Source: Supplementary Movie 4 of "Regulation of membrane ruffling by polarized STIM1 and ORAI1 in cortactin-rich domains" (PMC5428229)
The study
The authors ask whether STIM1, a calcium sensor in the endoplasmic reticulum, and ORAI1, a plasma membrane calcium channel, have a role in cell-edge dynamics and migration. They use human U2OS osteosarcoma cells, including lines in which either gene was knocked out by CRISPR/Cas9, along with C2C12 and HeLa cells.

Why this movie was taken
It shows STIM1-knockout U2OS cells, to be compared with wild-type cells filmed in the same way in another movie. Cells transiently express GFP-tagged cortactin, a regulator of the actin cytoskeleton that the authors use as a marker of membrane ruffling. Single panel, greyscale: brighter means more GFP-cortactin fluorescence. Wide-field epifluorescence, 37 °C, Leibovitz's L-15 medium with 10% serum, one image every 3 s for about 10 min (206 frames). No drug addition is described. No clock or scale bar is visible in the frames supplied, and the scale is not stated.

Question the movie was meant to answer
How do the cell edge and the cortactin signal behave over time in a cell lacking STIM1?

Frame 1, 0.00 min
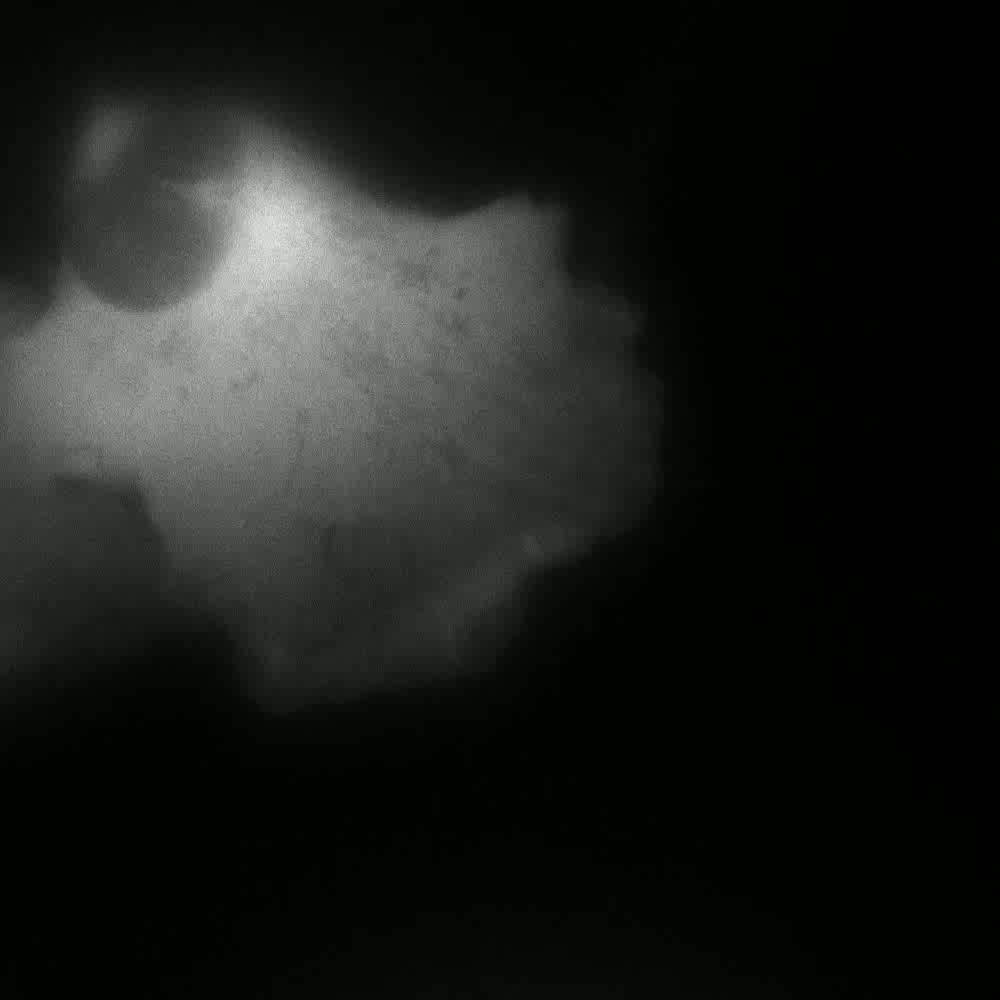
Cortactin binds branched actin filaments and stabilises the Arp2/3 junctions that push the membrane forward, so in a ruffling cell it normally concentrates in a narrow band at the lamellipodial edge and in folds that lift off it. Rac signalling drives this recruitment. STIM1 normally senses falling calcium in the endoplasmic reticulum and opens ORAI1 at the plasma membrane. This U2OS cell lacks STIM1, so the movie asks how well its edge can still recruit cortactin, protrude and ruffle without that store-operated route.

At the start the cell is well spread, with a broad, thin lamella extending away from the nuclear region, and most of its GFP-cortactin is in the cytoplasm. The protein is excluded from the large rounded compartment, probably the nucleus, whose second dark lobe could be a fold or another nucleus. Signal is strongest beside it, where the cell is probably thickest; in wide-field this need not mean local enrichment. Small dark spots are probably vesicles or other organelles that exclude cortactin. Most of the angular margin has no bright cortactin rim, but a faint oblique band near one stretch of the lamellar edge may be a ruffle or fold. A dimmer neighbour lies alongside. One frame cannot show whether any edge is advancing.

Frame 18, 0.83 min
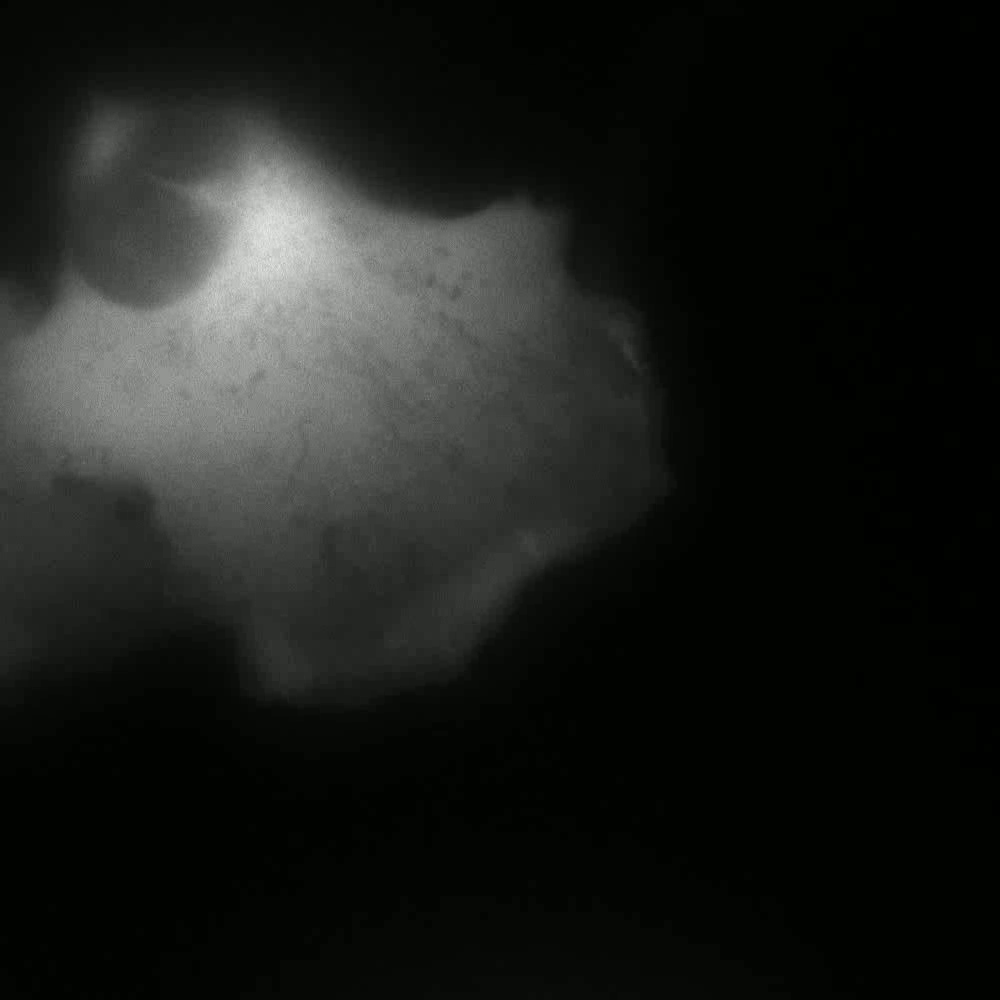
The knockout cell still remodels its edge, but in small, separate patches. On the lamellar margin farthest from the nucleus, a short, narrow cortactin-rich fold appears by about 0.4 min and brightens, while the edge a little further along pushes out slightly. Cortactin has probably joined newly branched Arp2/3 actin there, though membrane folding back would also stack more cytoplasm in the light path and brighten the signal in wide-field. So at least some ruffle-like activity does not need STIM1.

Elsewhere the cell gives ground. The thin flap outside the oblique band noted earlier draws in, leaving a smoother margin closer to the band. The tip of the adjacent lobe shortens and blunts, and the lamella just behind that tip brightens as it withdraws, so folding or bunching of the thin sheet may add to the signal there too. Weakened adhesion or local actomyosin pull could explain the retreat. The perinuclear cytoplasm and most of the margin barely change, so most cortactin remains cytoplasmic and no continuous rim has formed. Whether this is less ruffling than normal requires the wild-type movie.

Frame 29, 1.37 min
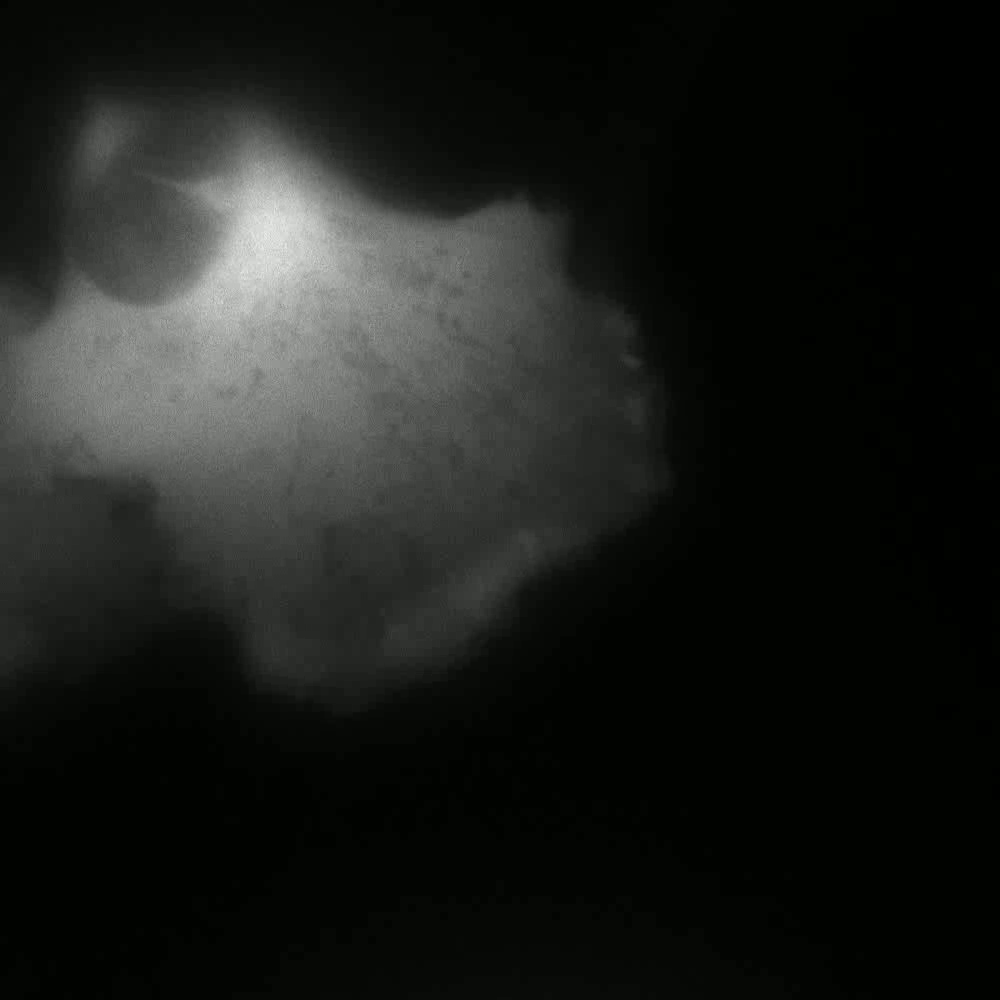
The knockout cell keeps ruffling on its far lamellar margin, but the activity stays local and breaks up instead of spreading. The single cortactin-rich fold seen earlier shortens to a small spot. From about 0.9 min a second patch appears a little further along the same margin, and both persist as separate foci while the edge beside them turns ragged and barely advances. Probably Arp2/3 branching is switching on in one short stretch as the older fold flattens or its actin disassembles, though small folds tipping into the light path would look similar.

The lobe at the bottom of the lamella reshapes: its corners round off while a short stretch between them pushes out slightly, so gain and loss nearly cancel. The oblique band stays in place, which suggests a stable thickening or fold more than a travelling ruffle. Around the nucleus the cytoplasmic cortactin pool hardly changes, so these edge events draw on little of it.

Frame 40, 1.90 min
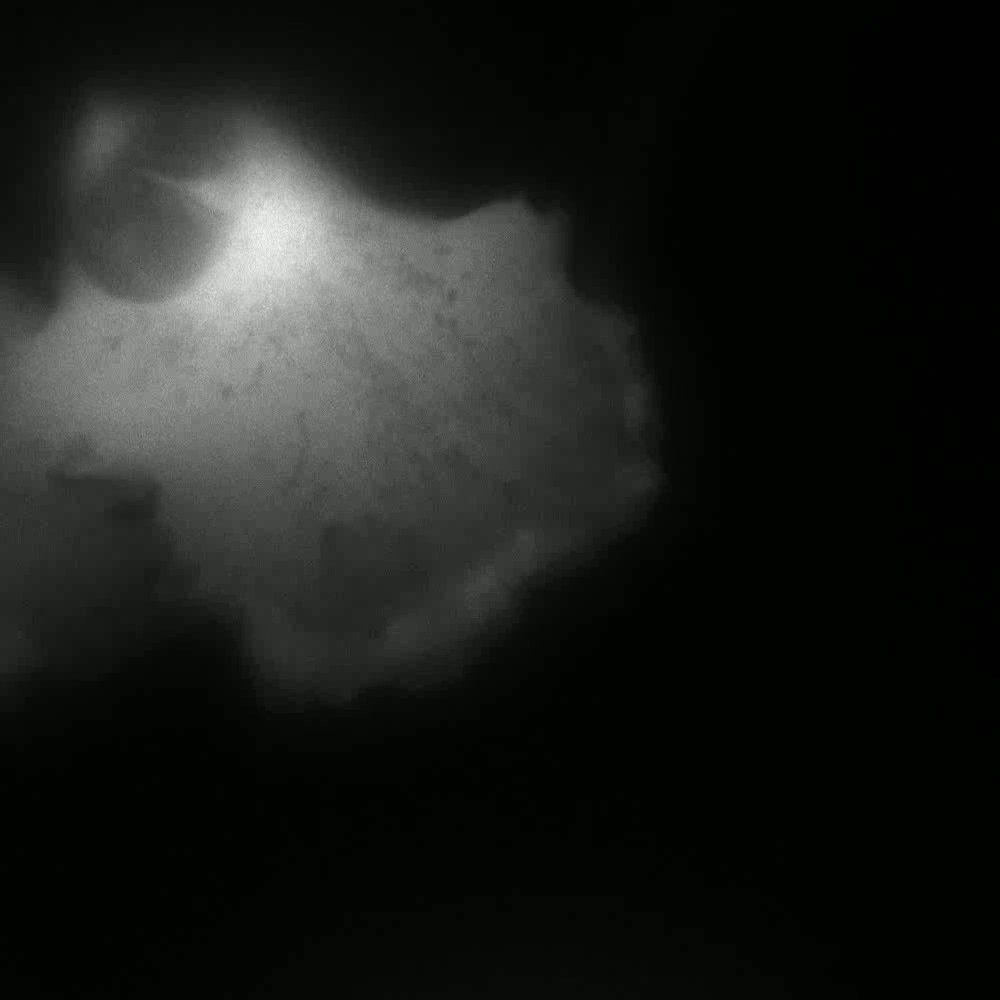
The knockout cell keeps turning over its cortactin foci on the far lamellar margin without converting them into an advancing front. The small, sharp spot left from the first fold fades, while the second patch persists and becomes softer and broader. A weak brightening strengthens at the angular corner further along, just as that corner blunts and draws in slightly. Gaining signal while losing ground fits a lamellipodium that lifts or folds back because it is poorly anchored, although fresh cortactin recruitment to branched actin could contribute.

The bottom lobe again trades gain for loss: its tip retracts and becomes notched, while the corner nearer the neighbouring cell fills out a little. The oblique band stays in place but looks patchier and slightly brighter in its middle, so it is probably not entirely static; some actin remodelling or folding may be occurring within it.

The dark organelles shift modestly. The brightest perinuclear cytoplasm gains a few per cent in signal, and the nuclear compartment also brightens as its border facing the lamella creeps back. Slight thickening of the cell body or a small focus shift could do this; either way the cell shows no export of cortactin from this pool to its edge.

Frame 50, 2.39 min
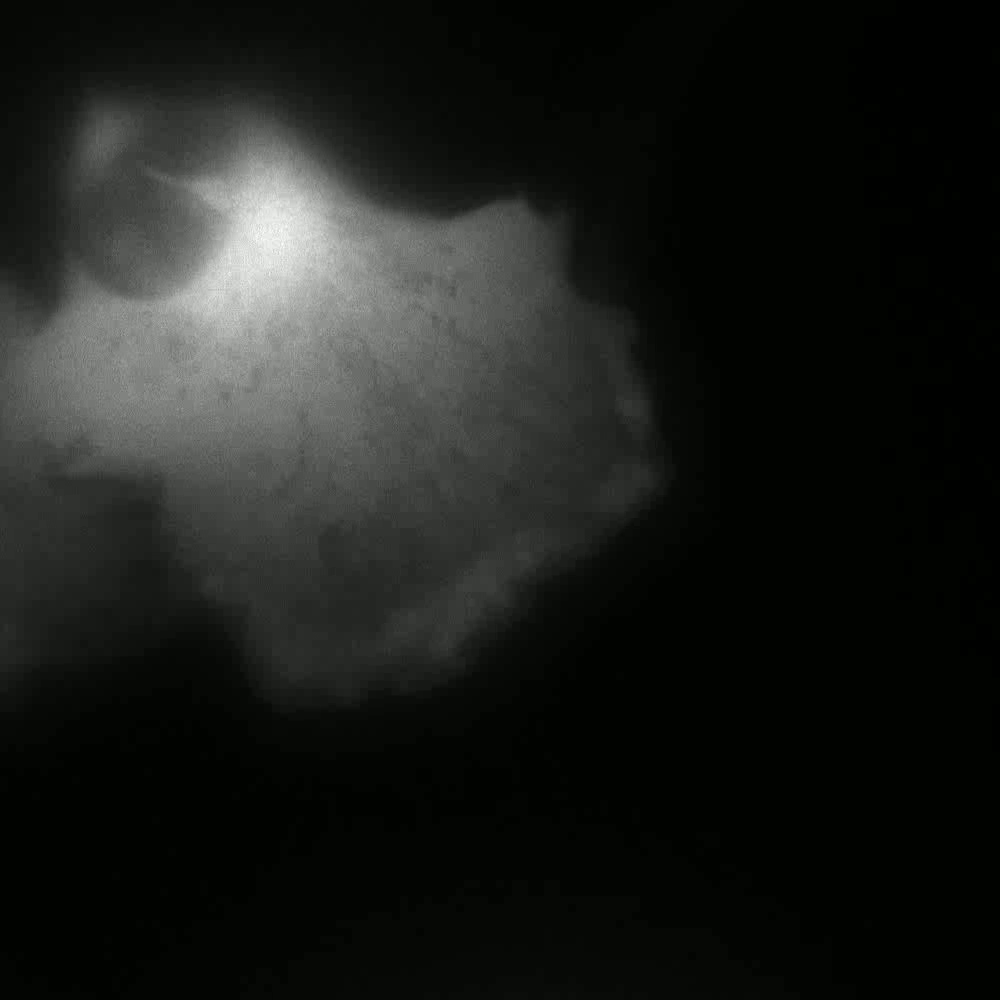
The knockout cell keeps reshaping its edge in place. At the angular corner of the far lamellar margin, the blunting and drawing-in seen earlier gives way to a slight extension, and the corner ends more pointed. Its brightening softens and spreads inward, while the edge just beside it draws in a little and the neighbouring patch persists. A lifted fold settling back down could explain this, as could a brief burst of branched actin assembly; neither becomes a sustained front.

The oblique band loses its bright middle and spreads as a fainter, broader zone toward the bottom lobe, supporting the view that it is slowly remodelled. Cortactin may be leaving disassembling branched actin there, or the fold may be flattening. Beside the band's lower end, the lobe's outer corner pushes out slightly; the rest of its outline changes little.

The thin, dark area inside the lamella keeps its size and depth, so this remodelling stays close to the margin. The perinuclear pool shows no convincing redistribution toward the edge.

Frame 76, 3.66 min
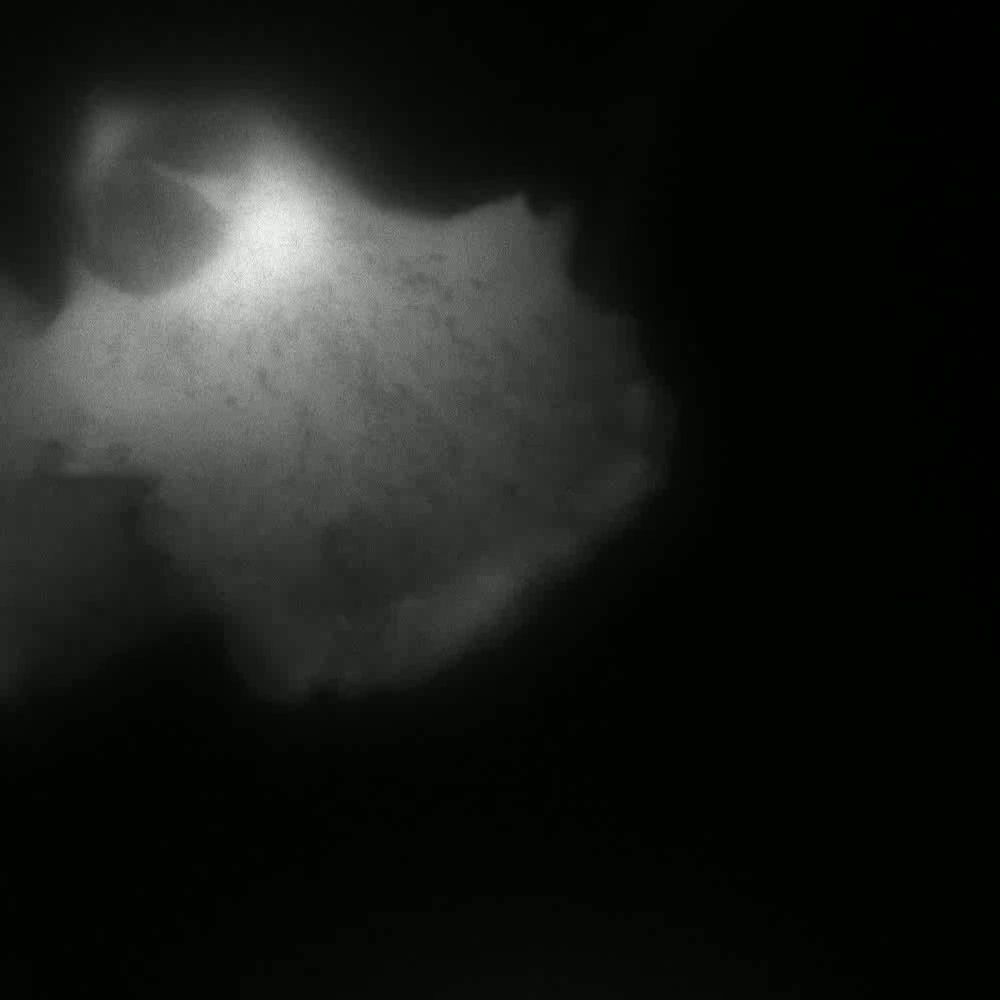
The knockout cell now pushes a short front forward on its far lamellar margin, the clearest net advance so far. The cortactin patch that had persisted there disperses by about 3.0 min as the notch between it and the angular corner fills in, and a thin, dim, rounded flap spreads beyond it. A fold settling flat would explain both the lost patch and the gained ground, though Arp2/3 branching may also be pushing this edge. The flap has no bright cortactin rim. At about 3.5-3.7 min a new, faint patch starts to form just behind it. Slow, local protrusion is therefore possible without STIM1.

The bottom lobe gives ground: its outer corner is absorbed by about 3.2 min and its tip retreats and stays notched, probably through local contraction or weak adhesion. The oblique band brightens and becomes more continuous again, so its earlier fading was reversible. The lamella also fills out slightly beside the neighbour. At the pointed corner between the far margin and the nuclear side, the outer half of the membrane thins and is scalloped away, leaving a sharp tip.

The perinuclear pool holds steady.

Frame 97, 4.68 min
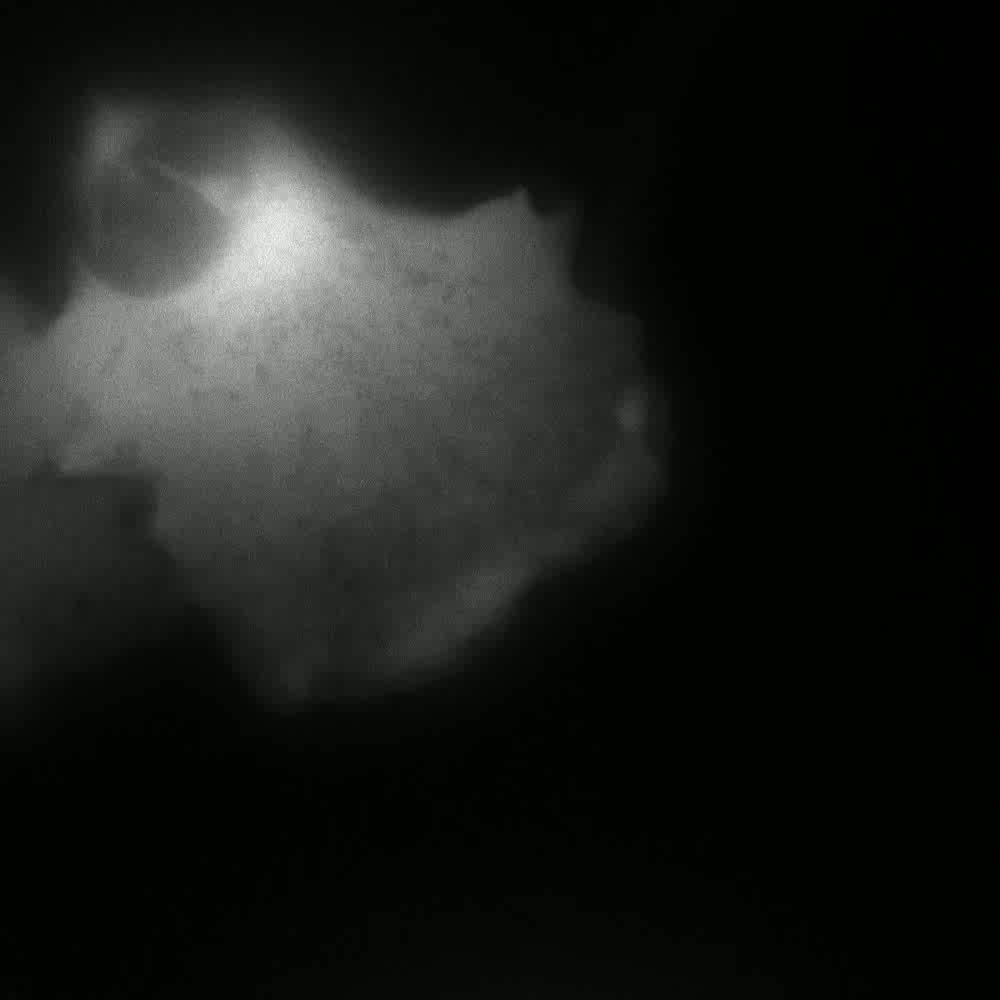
The knockout cell does not hold its advance steadily: the thin flap on the far lamellar margin draws back by about 4.1-4.4 min, while the new cortactin patch behind it tightens into a compact bright focus, mostly between about 3.8 and 4.2 min. Gaining signal as the flap gives ground fits a poorly anchored lamellipodium folding back onto itself, though cortactin binding to a dense knot of branched actin could look the same. By 4.68 min a dim flap has spread out again beyond the focus, which persists. The same short stretch can thus protrude, withdraw and protrude again within about a minute, yet the focus stays a single spot and no ruffle spreads along the edge.

At the angular corner, the cortactin patch becomes broader and more diffuse and drifts inward, while the middle of the oblique band remains bright. The bottom lobe's ragged notch smooths over as its margin evens out, probably by small local filling, with little net advance.

The perinuclear cortactin pool is not visibly redistributed. Sharper nuclear creases and fainter organelles probably reflect a small focus shift.

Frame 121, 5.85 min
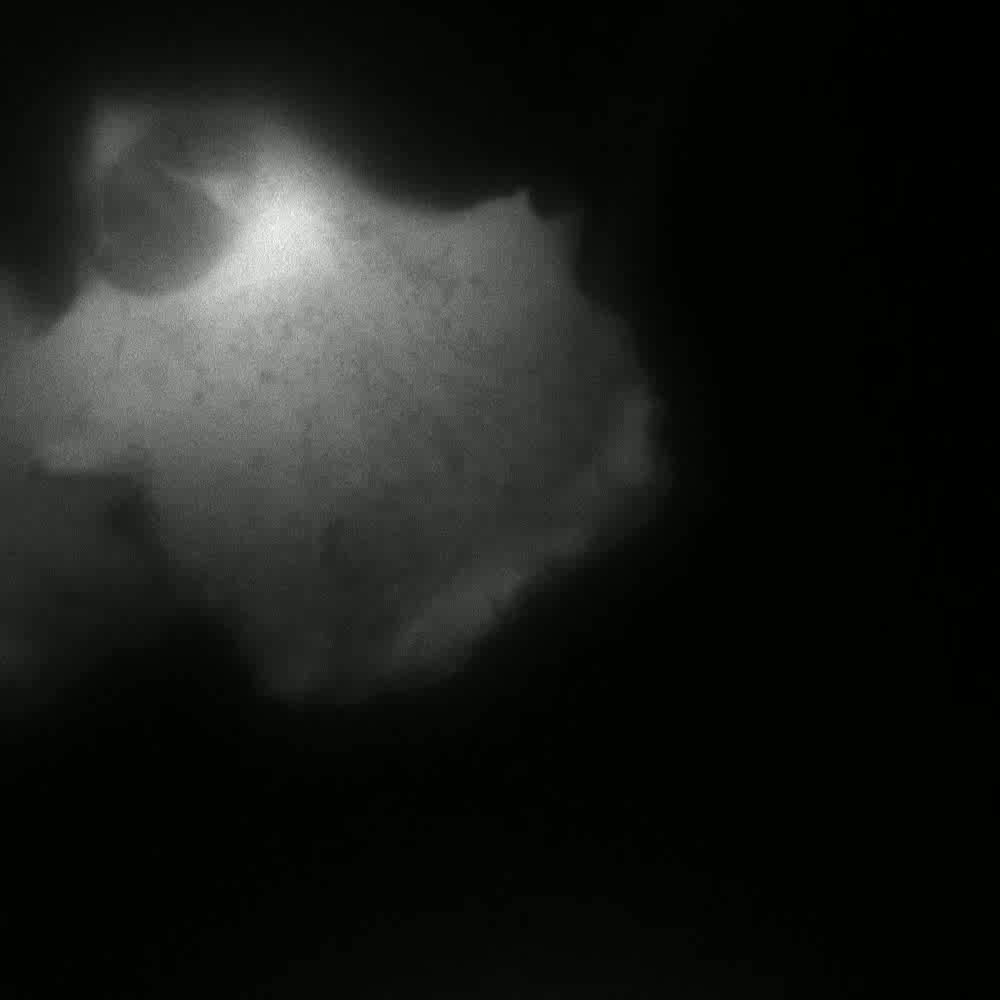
The knockout cell dismantles its compact cortactin focus and replaces it with a broader zone on the far lamellar margin. The focus opens into a hollow, ring-like patch by about 5.1 min and has broken up by about 5.3 min, as the thin flap outside it withdraws. By 5.66 min a softer band runs along that stretch of edge, and it persists. The hollow stage suggests a fold opening out and collapsing, although actin could be disassembling in the old knot while cortactin joins new branches beside it. The signal still forms no continuous rim. The neighbouring shoulder on the nuclear side draws in and smooths, so the far margin makes little net gain.

On the other side of the cell, the concave margin beside the nucleus moves smoothly outward by about 7% of the nuclear compartment's width, with no visible cortactin patch. Slow spreading or slackening of tension along that edge could explain it. The short process overlying the neighbour also lengthens clearly.

The oblique band becomes better defined along its inner border as its outer margin turns ragged and pulls in slightly, consistent with local folding or contraction. The perinuclear cortactin pool remains unchanged.

